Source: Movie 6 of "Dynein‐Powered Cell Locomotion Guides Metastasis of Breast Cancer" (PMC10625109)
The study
The authors culture human breast cancer cells on soft gels printed with collagen lines and film them under drugs that target myosin, microtubules or microtubule motors, to test what each contributes to cell shape, adhesion and migration.

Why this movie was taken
It tests the role of microtubules in cells whose myosin is already inhibited. MDA-MB-231 cells, pretreated with blebbistatin (inhibits non-muscle myosin II), then receive 10 µM nocodazole (disassembles microtubules); the label at top left names the current treatment. Cells are seen in transmitted light, with no fluorescent marker in them. Green, shown only in the lower-right quadrant, is the collagen type-1 grid: 1 µm lanes, 15 µm apart, crossing at 22°, on a gel of G′ = 8.6 kPa. The authors call cell extensions that follow the grid 'dendritic'-like protrusions. The printed clock (h:min:s) runs from 00:00:00 to 21:01:00; the frame interval is not stated. Scale bar 100 µm. Arrows may appear.

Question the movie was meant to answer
What happens, if anything, to the shape and protrusions of blebbistatin-treated cells after nocodazole is added, and when?

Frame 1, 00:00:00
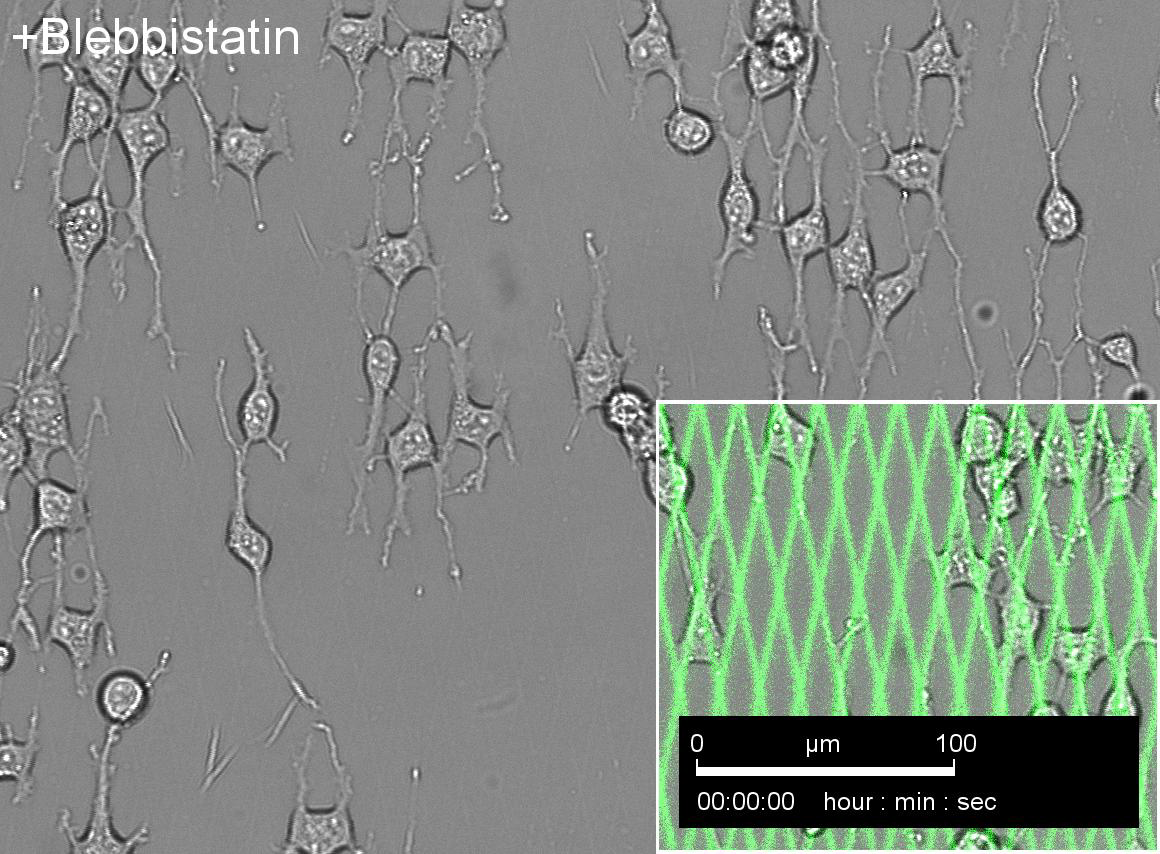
These MDA-MB-231 breast cancer cells can grip the soft gel mainly where collagen is printed, so integrin adhesion confines them to micrometre-wide lanes. Normally, actin polymerisation pushes protrusions out along such lanes, myosin II pulls on the actin network to retract and tension them, and microtubules supply transport and perhaps stiffness or motor-driven pushing. Blebbistatin has removed most of the myosin pull. Nocodazole will then test whether the extensions need microtubules. The order matters: losing microtubules releases GEF-H1, and in this cell line nocodazole activates RhoA and so, usually, myosin contraction (PMC7399486). With myosin already blocked, any collapse would be harder to blame on that contraction.

At the moment, with only blebbistatin named, most cells are in the 'dendritic'-like state. Compact bodies about 20 µm across send out thin processes, some 60 µm or longer, that run along the grid's lane directions and fork, probably at lane crossings. Cell edges curve inward between processes, bridging non-adhesive gel, which suggests that some cortical or membrane tension remains. Small knobs and side twigs at many tips are probably sites of active exploration, though one frame cannot show movement. A few cells are round and bright-rimmed, so poorly spread or possibly dividing or dying. Microtubules themselves are invisible here; their contribution must be inferred from shape.

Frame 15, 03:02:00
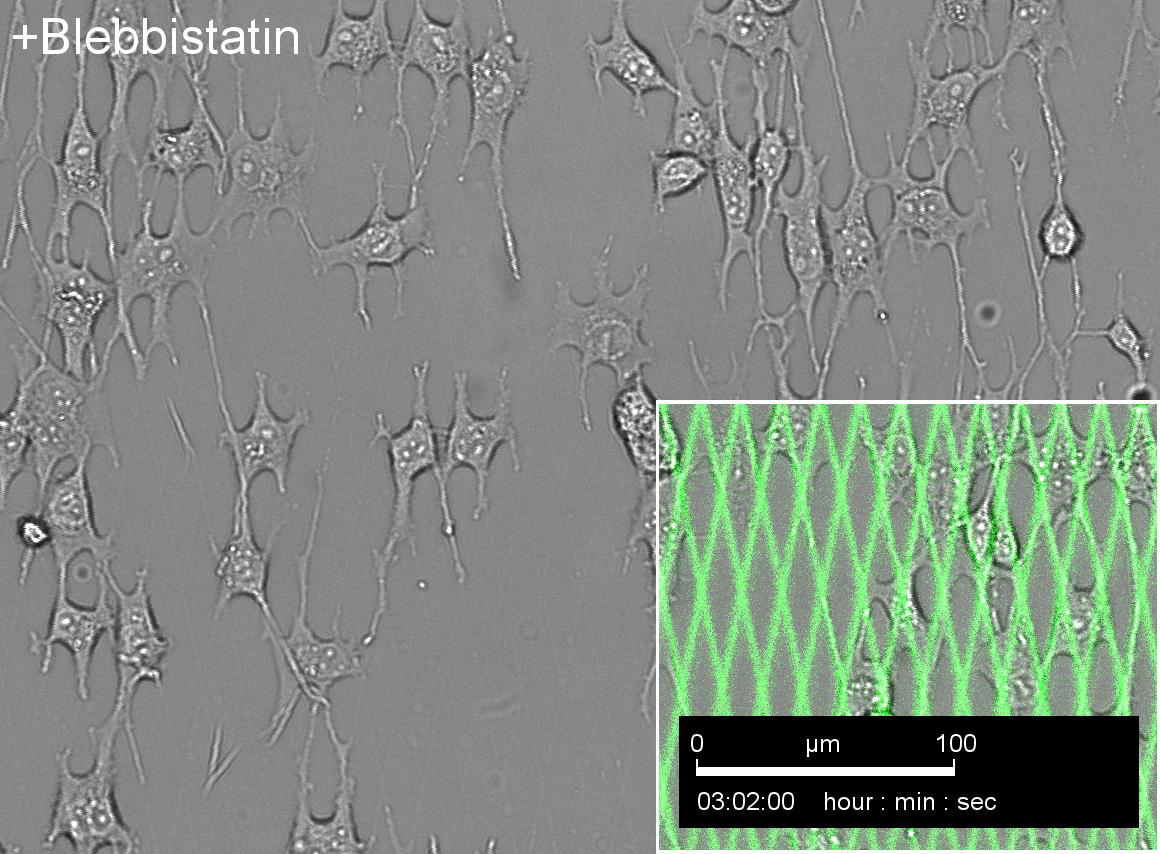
Still under blebbistatin alone, these cells keep migrating and exploring the grid, and many spread further, so this is a moving baseline for the nocodazole test. The area covered by cells grows by roughly a fifth. Several compact bodies have become broader and flatter with short prongs at their corners, and the spaces between neighbouring processes are now bounded by wider, arched edges. With little myosin tension pulling the cortex inward, actin polymerisation probably pushes the margin out until membrane tension and the adhesive lanes limit it; the drug's effect may also still be developing.

One cell slips out of the central cluster and travels roughly 100 µm along the lanes, mostly in the first 90 minutes, then slows and widens with a long thin tail behind it. Strong myosin contraction is therefore apparently not required for translocation, though residual activity is possible. The lower-left round cell respreads into a pronged shape as a single cell, so it was not dying. It could still have been leaving mitosis, because blebbistatin blocks cytokinesis and makes other cells multinucleate (PMC4886532). Long processes persist, but individual ones come and go.

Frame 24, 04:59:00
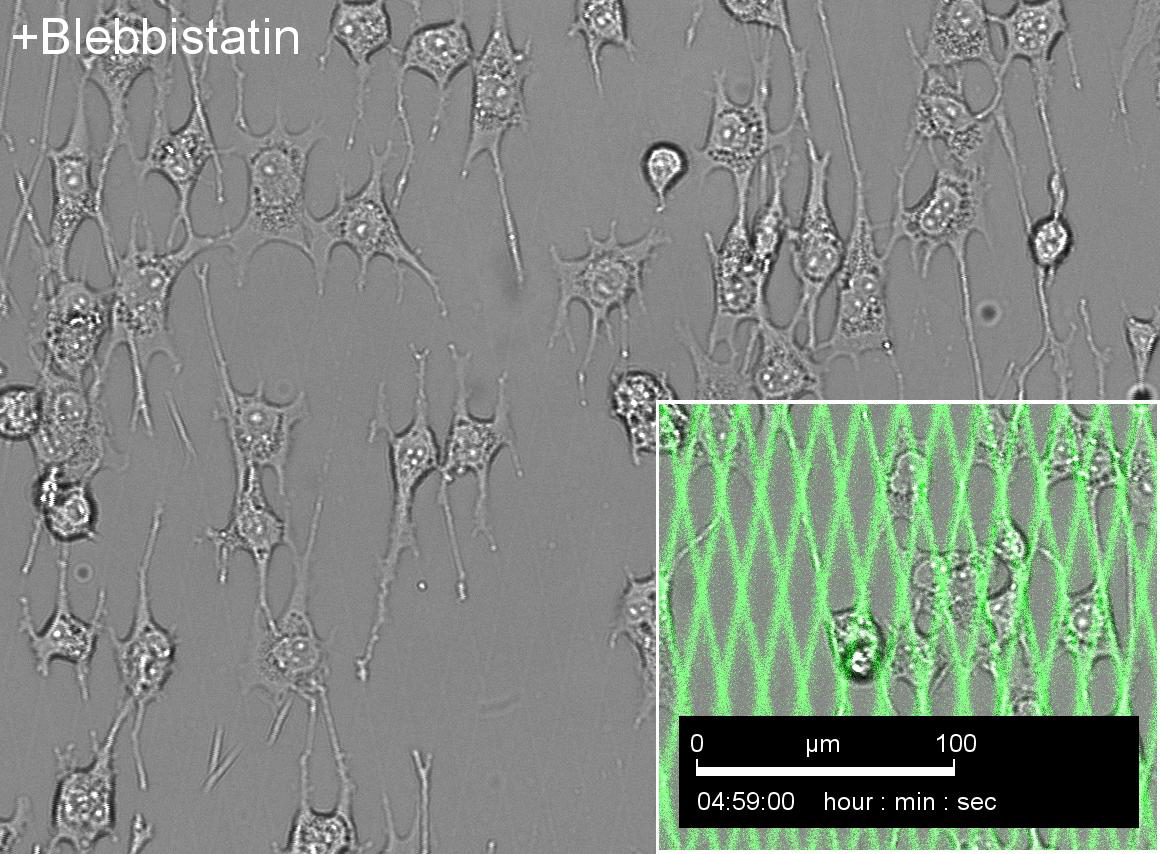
Blebbistatin remains the only drug, and the cells keep their branched shapes while still extending and moving, so sustaining this state seems not to need full myosin II activity. A cell at the lower left lengthens a thin process by roughly 25 µm toward its upper neighbours as its body shifts the opposite way. Another glides about 25 µm along the lanes into the fork below the upper-right cluster, then spreads there. Actin polymerisation, with microtubules and their motors, probably drives these extensions.

Spreading is not one-way: a cell at the left of that cluster loses its corners and becomes a bright, round body with one remaining tail, most clearly after about 04:20. It may be weakening its adhesion or entering mitosis; the lack of a division cannot decide, since cytokinesis needs myosin II. Cells at the left edge also round up. Small round vacuoles, probably swollen endosomes or lysosomes, begin to collect around the nuclei of several flat cells from about 04:00. Rounding and vacuoles before nocodazole therefore belong to the baseline; a microtubule effect should show as more widespread or synchronous loss of processes.

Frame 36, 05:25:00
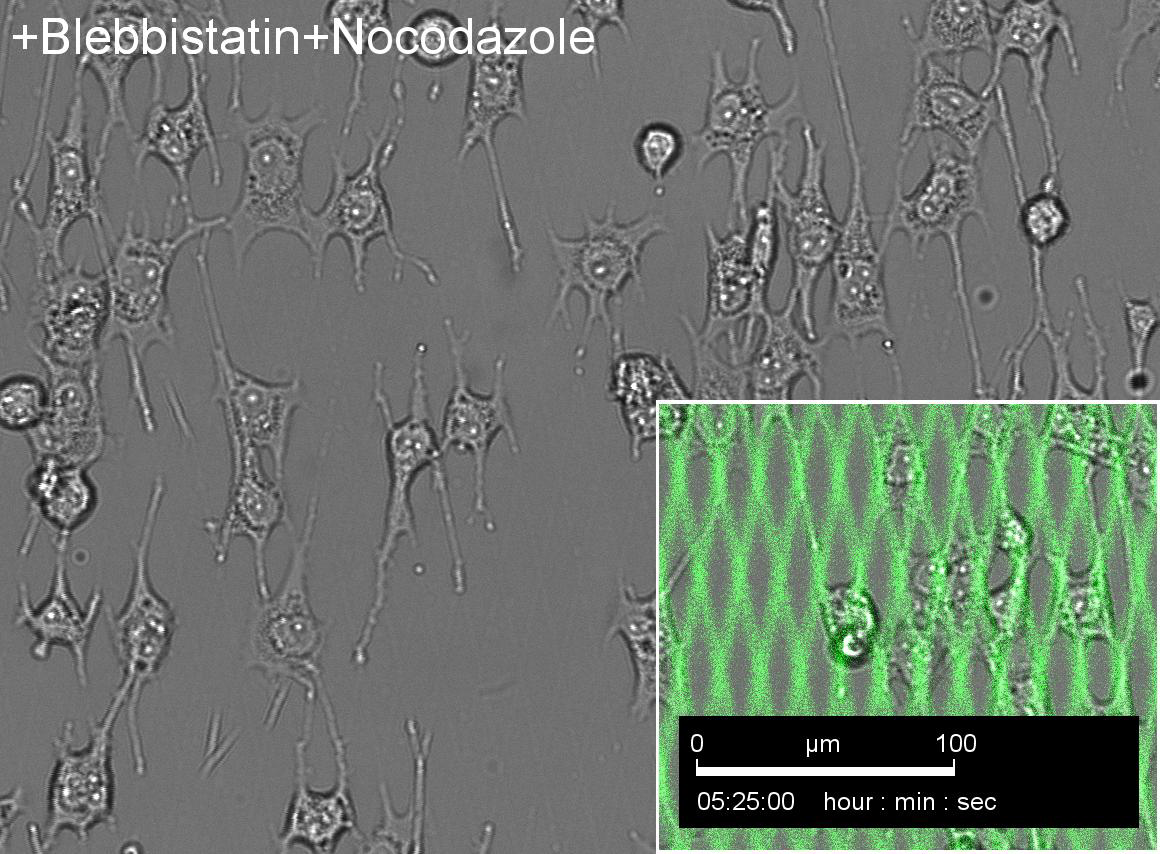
Nocodazole is announced at about 05:12, and roughly 13 minutes later most cells still hold their branched shapes. Losing microtubules, if that has begun, has therefore not yet caused a general collapse. In other cells, 10 µM nocodazole dismantles dynamic microtubules within minutes, while stabilised ones last longer. Existing processes may thus be held for now by collagen adhesion and actin, or by surviving microtubules.

Local changes are small and mixed. The cell above the long-tailed central pair narrows a broad, wedge-shaped extension into a thin, bent process. The left cell of that pair has already lost its forked tip by the announcement, leaving a bead on the lane. A cell at the upper edge is already compacting at 05:12 and is round by 05:25. These changes began around or before drug addition, so they cannot be assigned to it; the rounding could equally be mitotic. Focus shifts as well, so darker cell edges are not evidence of contraction.

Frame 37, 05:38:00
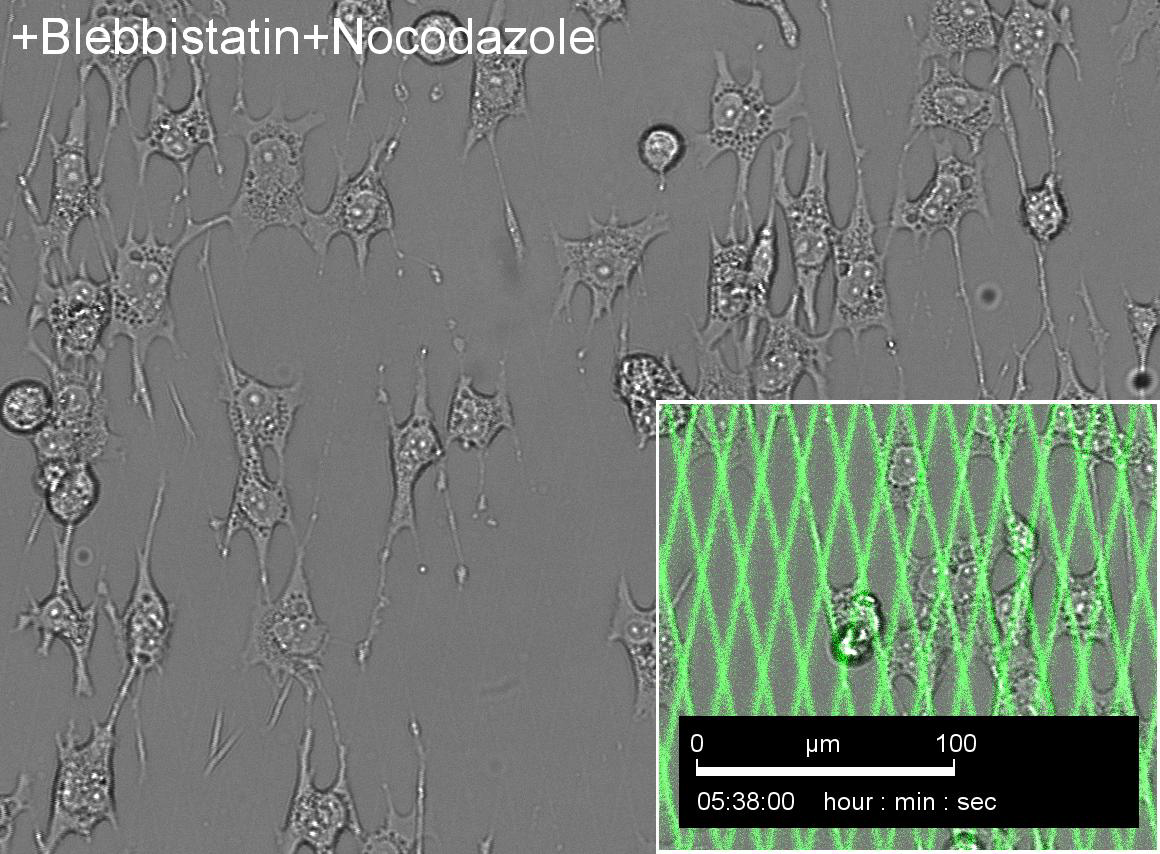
About 26 minutes after nocodazole, many long processes are losing their thickness, the first change shared by many cells that fits microtubule loss. The upper-centre cell's tail, the long tails of the central pair and the fork of the cell left of centre thin to threads or rows of beads. The pair's right cell also loses its upper prongs, leaving separate beads along their former course. Sharper focus exaggerates thinness, but not the new gaps and beads.

Several distal beads stay where the tips had been, so these shafts fail while the ends remain attached, rather than the tips simply releasing and reeling in. Probably, without microtubule support and transport, membrane tension drains cytoplasm from the shafts and pearls them. Myosin contraction is a less likely cause under blebbistatin, though residual activity remains possible.

Cell bodies mostly stay spread with short, broad corners, and the upper-right rounded cell becomes more oval, so adhesion is not failing generally.

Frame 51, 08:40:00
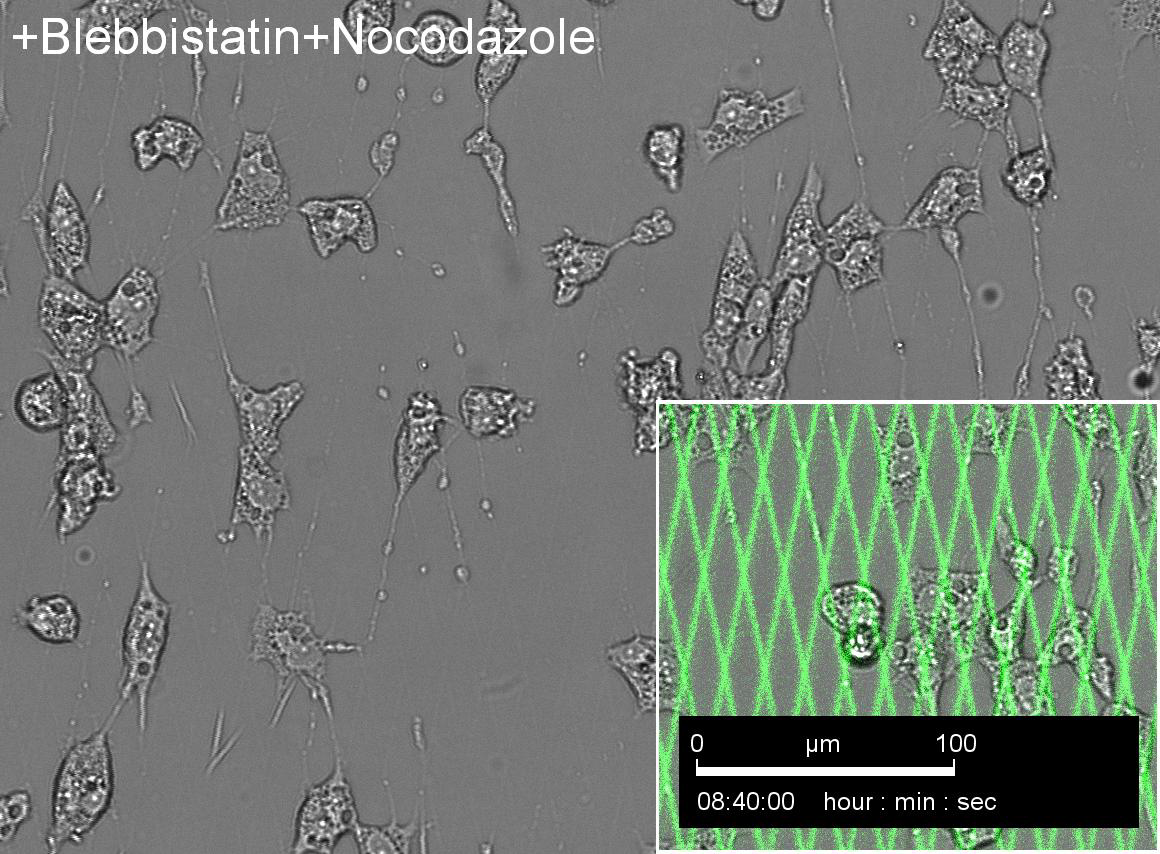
Over the next three hours, most cells lose the branched, 'dendritic'-like shape and settle into compact wedges, spindles or lumpy bodies. Most of this happens by about 07:09, two hours after nocodazole, and change is slower afterwards. Long, thick processes therefore seem to need microtubules even with myosin inhibited, probably for stiffness, motor-driven pushing and membrane supply. Membrane tension and elastic actin cortex could pull the bodies in, though residual myosin activity remains possible.

Retraction is incomplete: threads and beads stay on the lanes. One upper-left cell leaves a cytoplasmic lobe on a thread, and the cell above the grid inset's left side stays joined to its lobe by a narrow neck. The upper-centre tail even refills with a swelling, so thinning was not irreversible. The bead at the long tail's tip in the central pair is pulled sideways, across the lanes, by a thread from the spiky cell at lower centre and becomes that cell's side spike; some pulling force therefore survives both drugs.

Vacuoles that had begun under blebbistatin become more conspicuous, one reaching about 7 µm, perhaps because vesicle traffic stalls without microtubules. Bodies mostly stay attached. Some right-hand processes, the upper tail of the stacked pair left of centre and a lower-left spindle cell persist, perhaps held by adhesion or stable microtubules.

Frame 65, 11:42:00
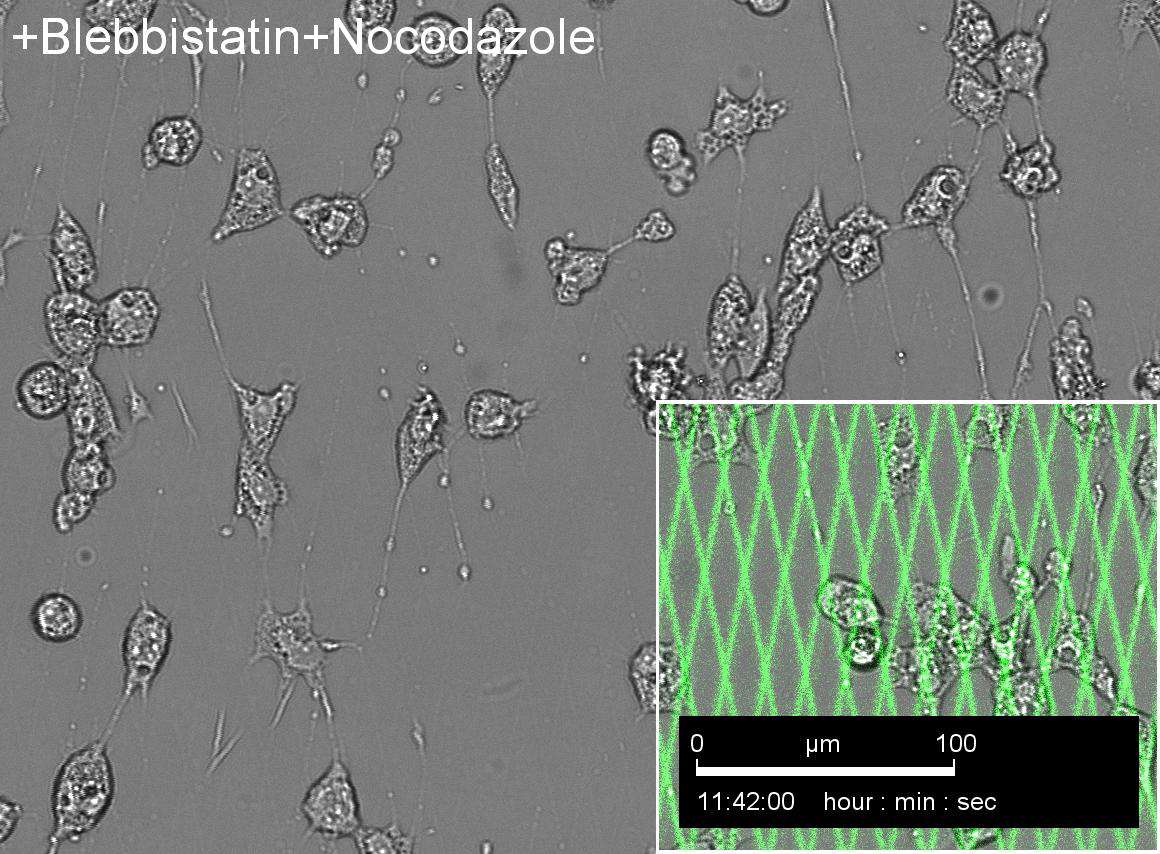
With blebbistatin and nocodazole both present, the cells compact slowly and almost stop travelling. Nearly all bodies stay within about 10 µm of where they were three hours earlier, most within 5 µm, whereas under blebbistatin alone one cell covered about 100 µm. Without microtubules and full myosin activity, local actin-driven edge changes probably no longer add up to directed movement.

Knobbly bodies become smoother and rounder, notably in the left cluster, and the lower-left spindle shortens to an oval. Cortical and membrane tension probably draw them in. A small cell at lower left rounds by about 10:11 and stays round. Mitotic arrest by nocodazole is possible, as is weakened adhesion; the missing division says little, because blebbistatin would block cytokinesis anyway.

The upper-centre tail's swelling condenses into a spindle joined by a thread, so cytoplasm is pooling rather than rebuilding a shaft. The wedge-shaped cell left of the upper-right cluster becomes star-shaped, with short knobbed prongs, late in the interval, so actin remodelling probably continues. The spiky lower-centre cell draws the captured tail tip of its neighbour closer to its body. Old threads and beads persist, still anchored along the lanes.

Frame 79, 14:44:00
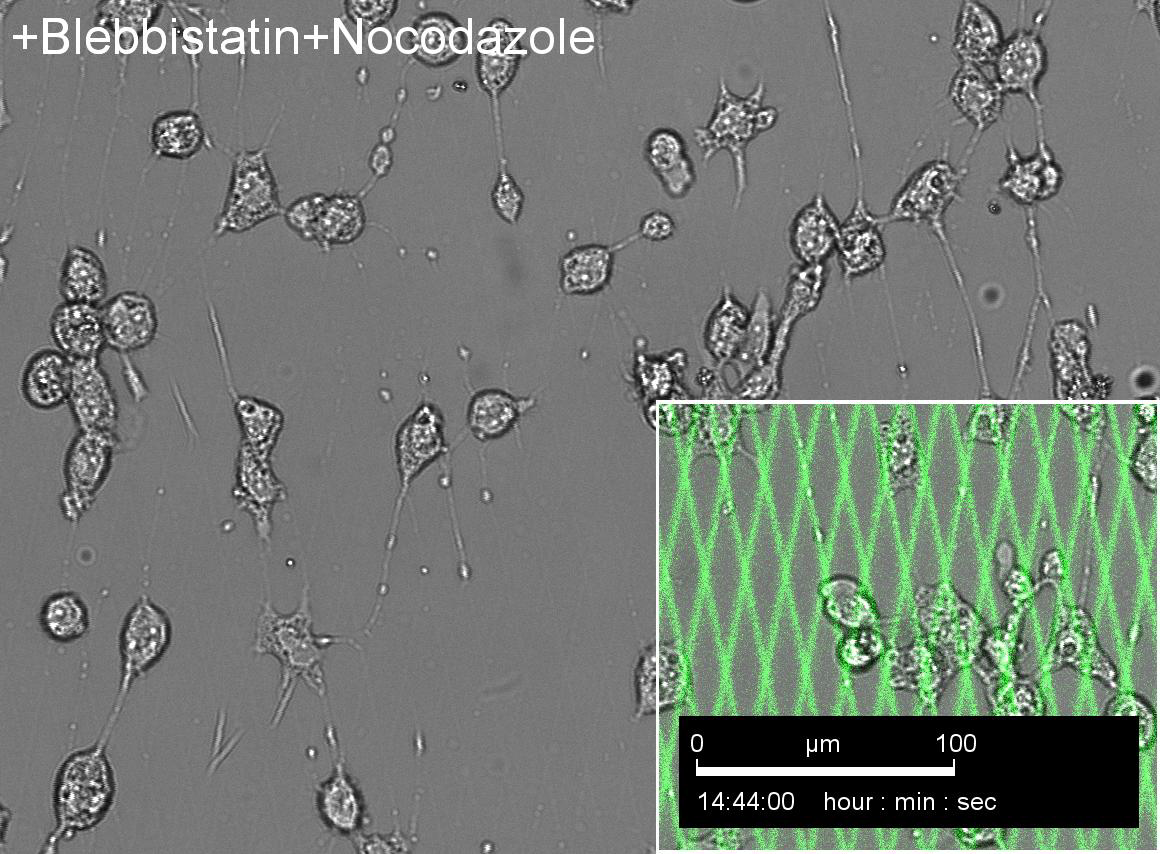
The cells keep compacting slowly, with no sign of recovery: more than nine hours after nocodazole, no cell has rebuilt a branched, 'dendritic'-like shape or travelled far. Pointed corners and knobs are absorbed into smooth ovals. The top spindle of the left cluster and the long cell in the upper-right cluster round up. The round cell left of the star-shaped one keeps its side lobe, but the lobe's knobs merge into a smoother, clearer bulge. With myosin inhibited, cortical and membrane tension probably does this, against little outward support.

Timing differs between cells. The wedge at the lower centre stays broad for most of the interval, then shrinks to a small oval, mainly in the last hour, leaving a beaded tail above it. The upper-centre spindle shortens further, consistent with cytoplasm pooling.

Some shapes resist. The star-shaped cell thickens its lower thread into a stubby prong about 20 µm long, so actin and collagen adhesion probably still support short extensions. The spiky cell at lower centre keeps short upper points, but it is weaker evidence: its side spike is the neighbour's captured tail tip, and a straight lower spike is a needle-like mark that lay there before the cell arrived. Many anchored threads persist.

